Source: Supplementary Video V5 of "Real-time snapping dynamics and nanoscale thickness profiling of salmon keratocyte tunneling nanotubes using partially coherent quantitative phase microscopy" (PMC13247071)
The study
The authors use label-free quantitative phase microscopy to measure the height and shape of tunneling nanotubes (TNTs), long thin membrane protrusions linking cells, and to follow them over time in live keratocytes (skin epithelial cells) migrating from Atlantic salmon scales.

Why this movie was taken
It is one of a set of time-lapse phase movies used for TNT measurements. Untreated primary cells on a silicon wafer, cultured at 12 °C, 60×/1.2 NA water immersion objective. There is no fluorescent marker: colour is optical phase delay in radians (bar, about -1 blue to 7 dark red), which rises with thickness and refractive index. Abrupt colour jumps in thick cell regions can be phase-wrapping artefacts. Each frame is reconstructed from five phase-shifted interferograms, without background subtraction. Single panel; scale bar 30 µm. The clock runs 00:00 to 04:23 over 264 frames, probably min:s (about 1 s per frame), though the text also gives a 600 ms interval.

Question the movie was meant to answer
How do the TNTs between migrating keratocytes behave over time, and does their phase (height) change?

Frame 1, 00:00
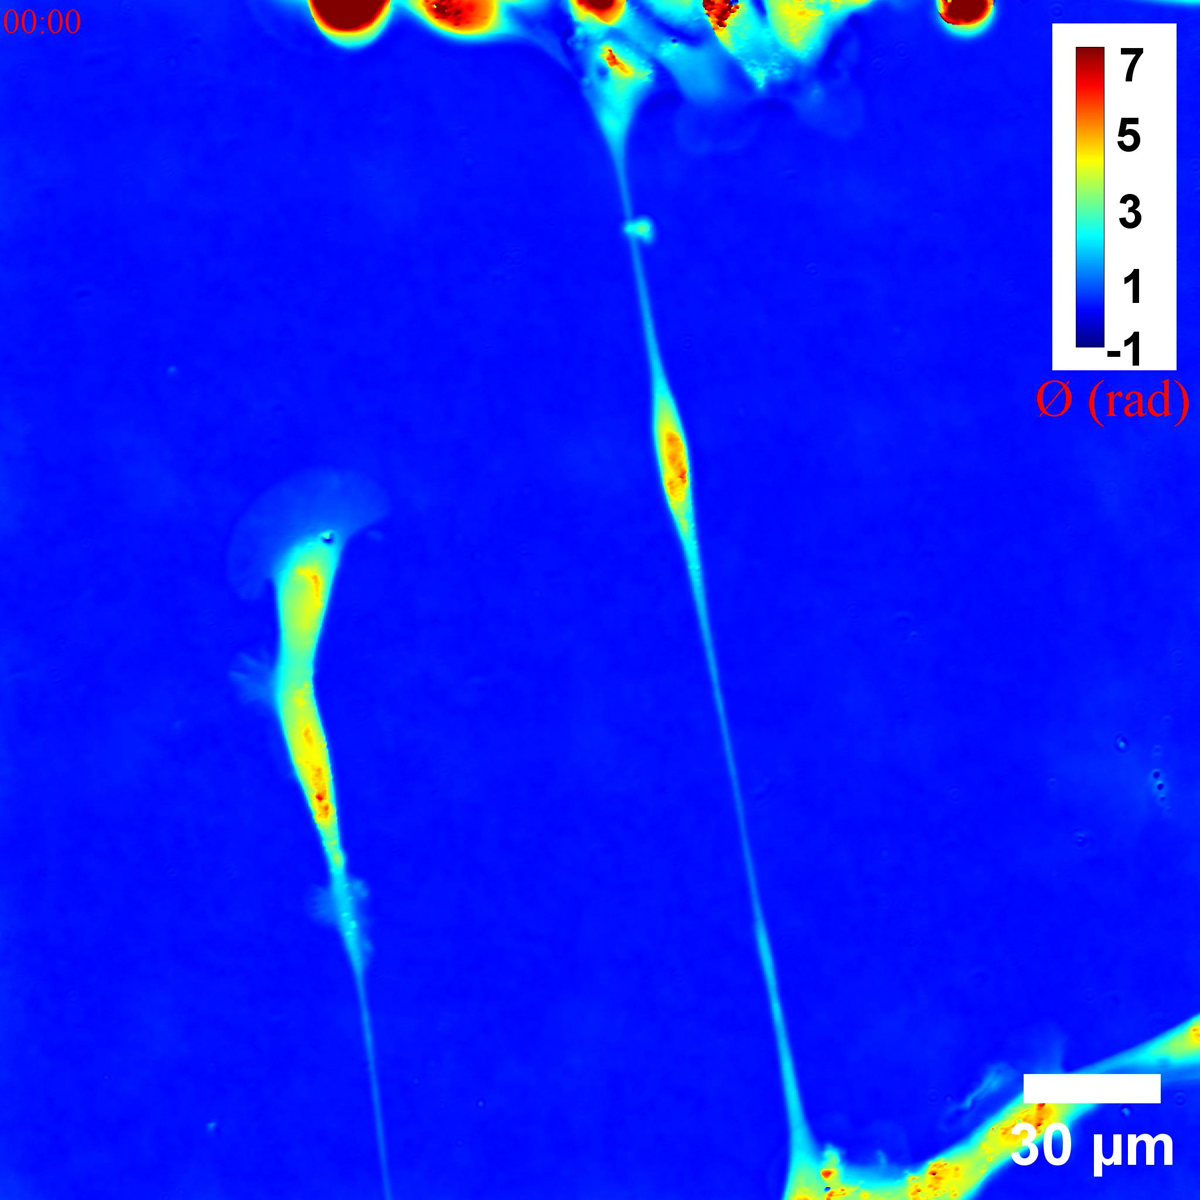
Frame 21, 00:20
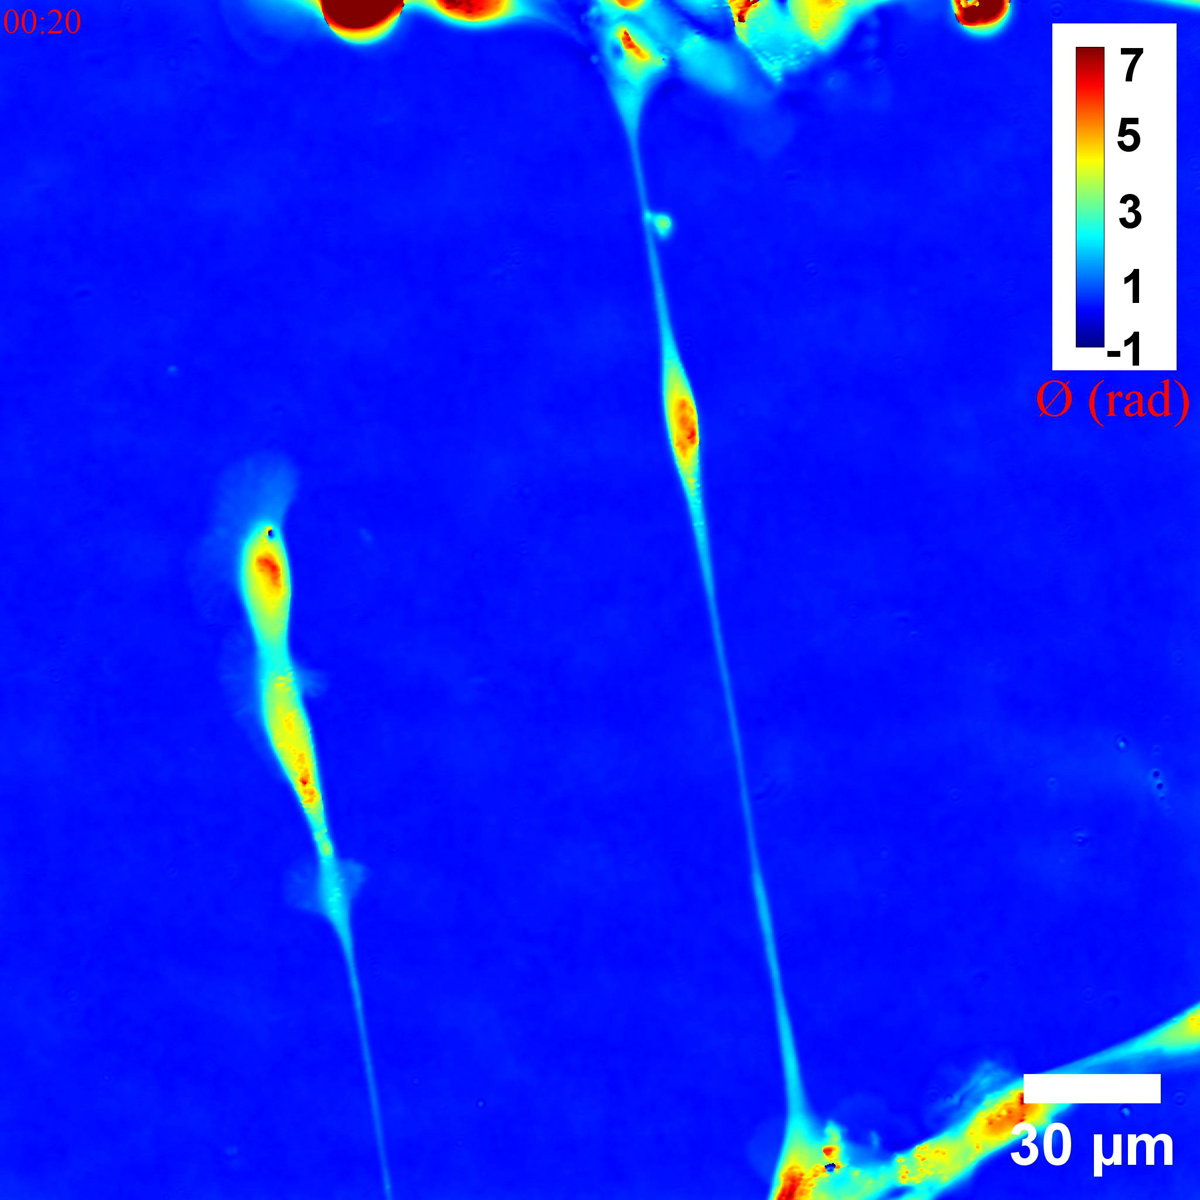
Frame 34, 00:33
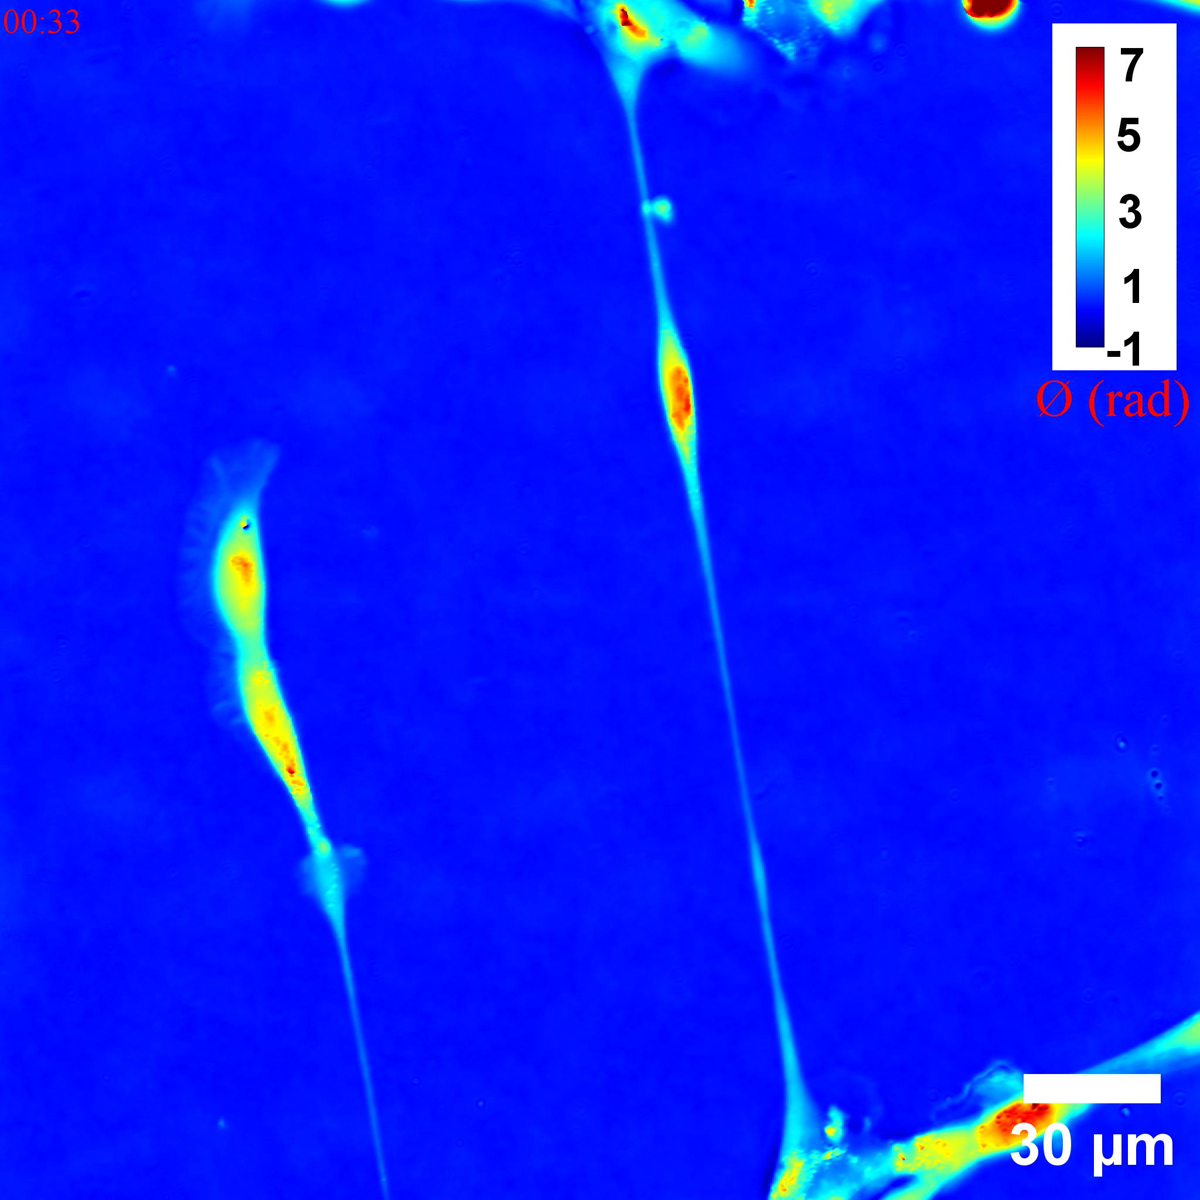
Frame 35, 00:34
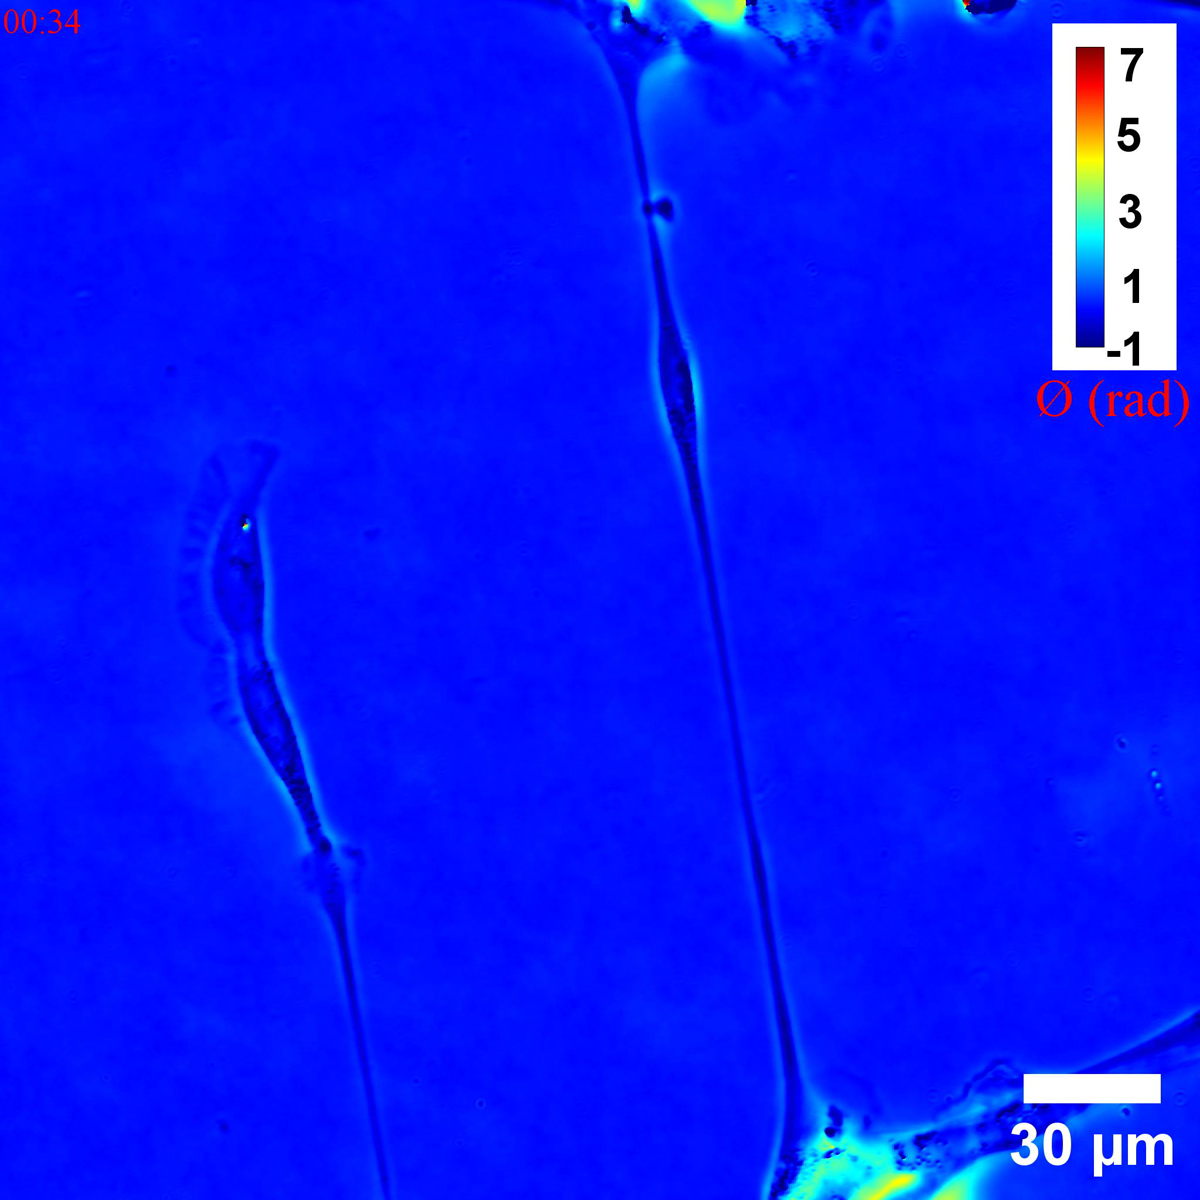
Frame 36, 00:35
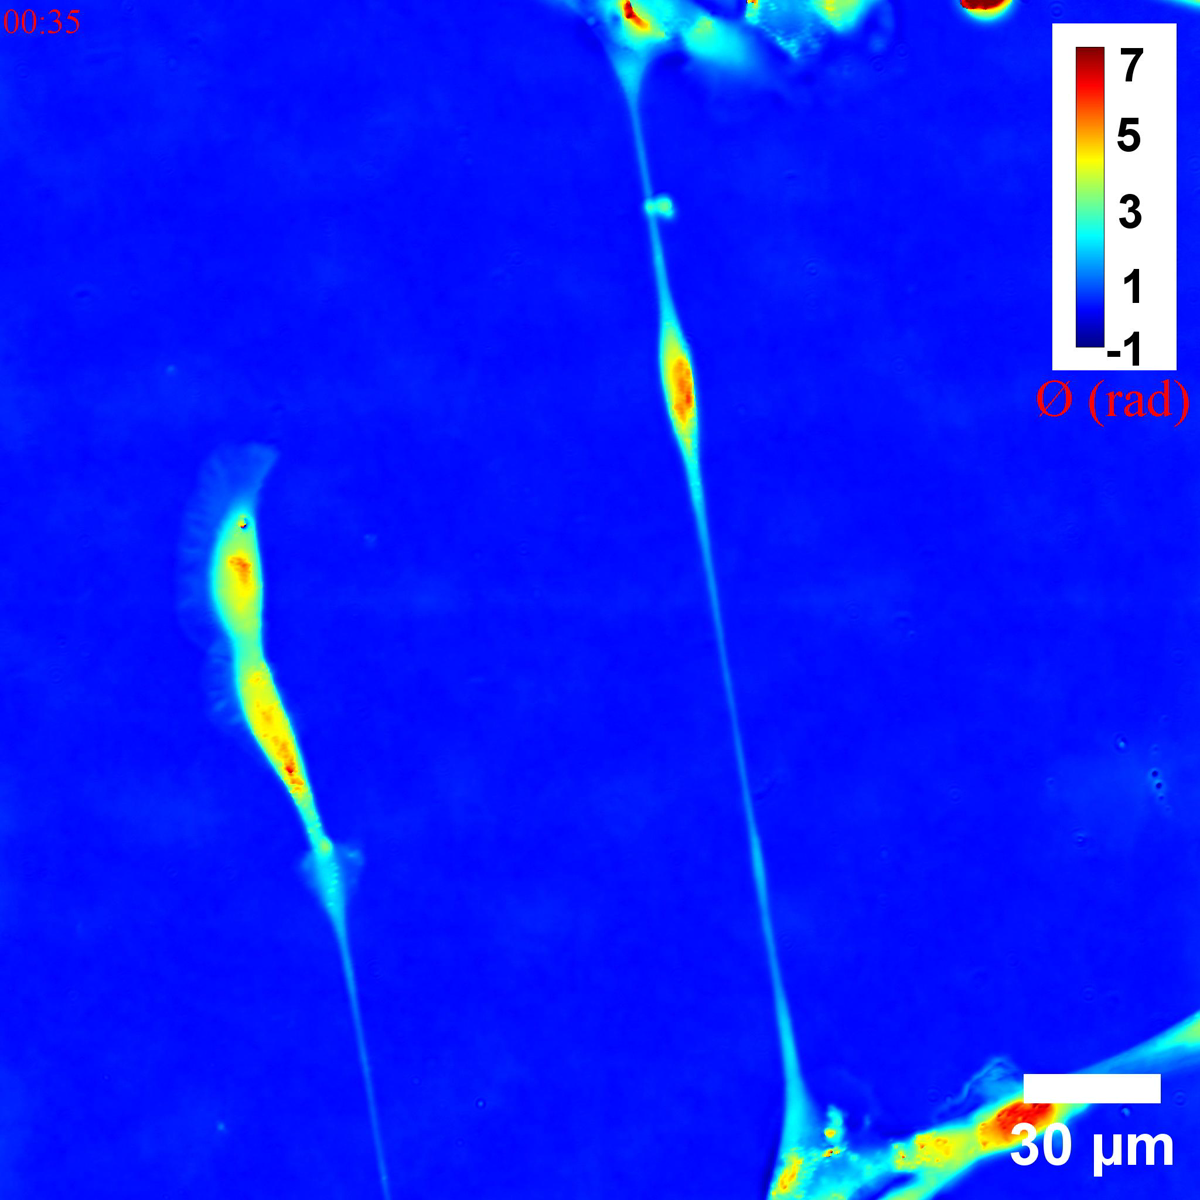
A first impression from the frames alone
One thread behaves as two mechanically different segments that meet at the swelling, and only the far one stretches, thins and breaks. Frames: the spindle-to-swelling part keeps its length (about 105 to 99 µm) and holds near 0.6 rad until about 02:50. The swelling-to-cone part nearly doubles in length (about 44 to 79 µm), falls from about 1.5 to 0.3 rad above background and then snaps. The part that stretches starts with the higher phase, so the thinner part is the stiffer one. Inference: a single uniform membrane tube under one tension should share strain more evenly. The swelling may be a junction between two protrusions, one from the spindle cell and one from the far cell, with different cytoskeletal cores. Alternatively, the far part may be a reservoir of cytoplasm being drawn out of a cone. This differs from treating a TNT as one object with one height.

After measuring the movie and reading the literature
Cell thread stretches unevenly before it snaps
In one thread between two fish skin cells, the thread thins on both sides of a small bead before it snaps just past it, so the bead does not cleanly separate a stretching part from an unchanging part; why it thins was not tested.

Two limits come first. There is no label and no force measurement, so the cause of uneven stretching is untested. The local stretch read from fine texture also depends on the filter used.

Two keratocytes joined by a long thread move apart, with a small swelling in the thread. The first reader saw a rigid near half, a stretchy far half and the swelling as their junction. The outline is correct. Spindle-to-swelling length is almost constant (91 to 88 µm), while swelling-to-cone length grows from 26.5 to 62.7 µm at a fixed phase contour. Far-side phase falls from about 1.3 to 0.3 rad, and the thread breaks about 20 µm past the swelling.

The sharp division is not confirmed. In this one thread, the zone just above the swelling also thins, from 0.69 to 0.31 rad, ending like the far side. The near segment loses about 30% of its integrated phase without changing length. That loss could come from stretch balanced by uptake at the spindle, or from contents leaving.

Texture tracking favours local stretch but is not decisive. Filters of 21-61 frames give about a twofold separation above the swelling, and a rigid synthetic thread does not reproduce it at the 41-frame setting. Filters of 81 and 121 frames give no stretch or shortening. Synthetic threads show that weak filters are biased low when the fixed pattern is strong, but this does not fully explain the real 81-frame result.

The far side starts as a thick cone. Its integrated phase stays within 58-69 rad·µm² as its length more than doubles. This is consistent with a cone being drawn out, which was the reader's own alternative.

One of five other opened movies was measured. In MOESM8 strain is also uneven along a many-beaded thread. One large bead there separates 1.09-fold from 1.45-fold stretch, which supports the reader; the later segments vary from 1.11 to 1.69, which does not look like two uniform halves. The thin middle stretches most, against 'thinner is stiffer'.

The paper shows this movie in Fig. 3 and its last ten frames in Fig. 5, measured at one fixed place. It describes snapping as mostly sudden; the whole movie shows long thinning first. The nearest opened study reports that TNTs pulled too fast break and that actin sets tensile strength. What remains new is a position-resolved thinning record for one salmon thread: a modest result.

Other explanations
1. Two protrusions with different cores meeting at the swelling (about 15%). For: different endpoint lengths, break on one side, and a strain step at one bead in MOESM8. Against: the zone just above the swelling thins like the far side. Not testable without labels.

2. Thinner part is stiffer (about 5%). For: at the start the near part has lower phase and keeps its end-to-end length. Against: the early far part is the root of a cone, and in MOESM8 the thin middle stretches most (thickness there judged by eye).

3. Near side loses contents to the spindle cell with little stretch, or the swelling slips along the thread (about 15%). For: near integrated phase falls 30% at constant length; texture tracking with the 81-frame filter finds no net stretch. Against: filters of 21-61 frames find about twofold separation.

4. Artefact of fixed pattern or phase jumps (about 5% for the thinning; higher for the texture result). For: strong stationary pattern, filter dependence, three bad frames near 34-36 bridged. Against: off-thread controls near zero, and a rigid synthetic thread does not produce the large separation at the 41-frame setting.

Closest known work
Nearest opened: PMC9551289 (passages). HEK293 TNTs are elastic; those lengthening faster than about 0.5 µm/min tend to break; F-actin sets tensile strength, cadherin contact flexural strength. Same: axial load from separating cells breaks TNTs. Differs: whole-tube length; no local strain map in the passages read. Left as new: position-resolved thinning along one salmon TNT until rupture.

PMC10711657 (opened, search passages only): actin-driven TNT formation; nothing on a mid-tube junction in those passages.

Not opened, abstracts only: PMC7018976 (model of beaded nanotubes), PMC9950420 (swellings on retraction fibres), PMC3823856 (docked mitochondria as markers of bulk axon translocation).

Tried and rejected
- Raw-kymograph velocities were confused by the stationary pattern, so zero-velocity suppression was used.
- Filter check: the twofold near-side stretch is found at 21, 31, 41, 51 and about so at 61 frames, not at 81 or 121; excluding v below 0.5 px/frame did not change this. The claim was lowered from 'shown' to 'suggestive'.
- Ridge trackers jumped or locked to horizontal residues.
- Thread tracing failed at frame 204; later frames judged by eye.
- The 2.0 rad contour was irregular early on.
- MOESM8 was measured from green-channel brightness, not calibrated phase.
- Frame interval is ambiguous (clock about 1 s, text 600 ms), so no rates are claimed.

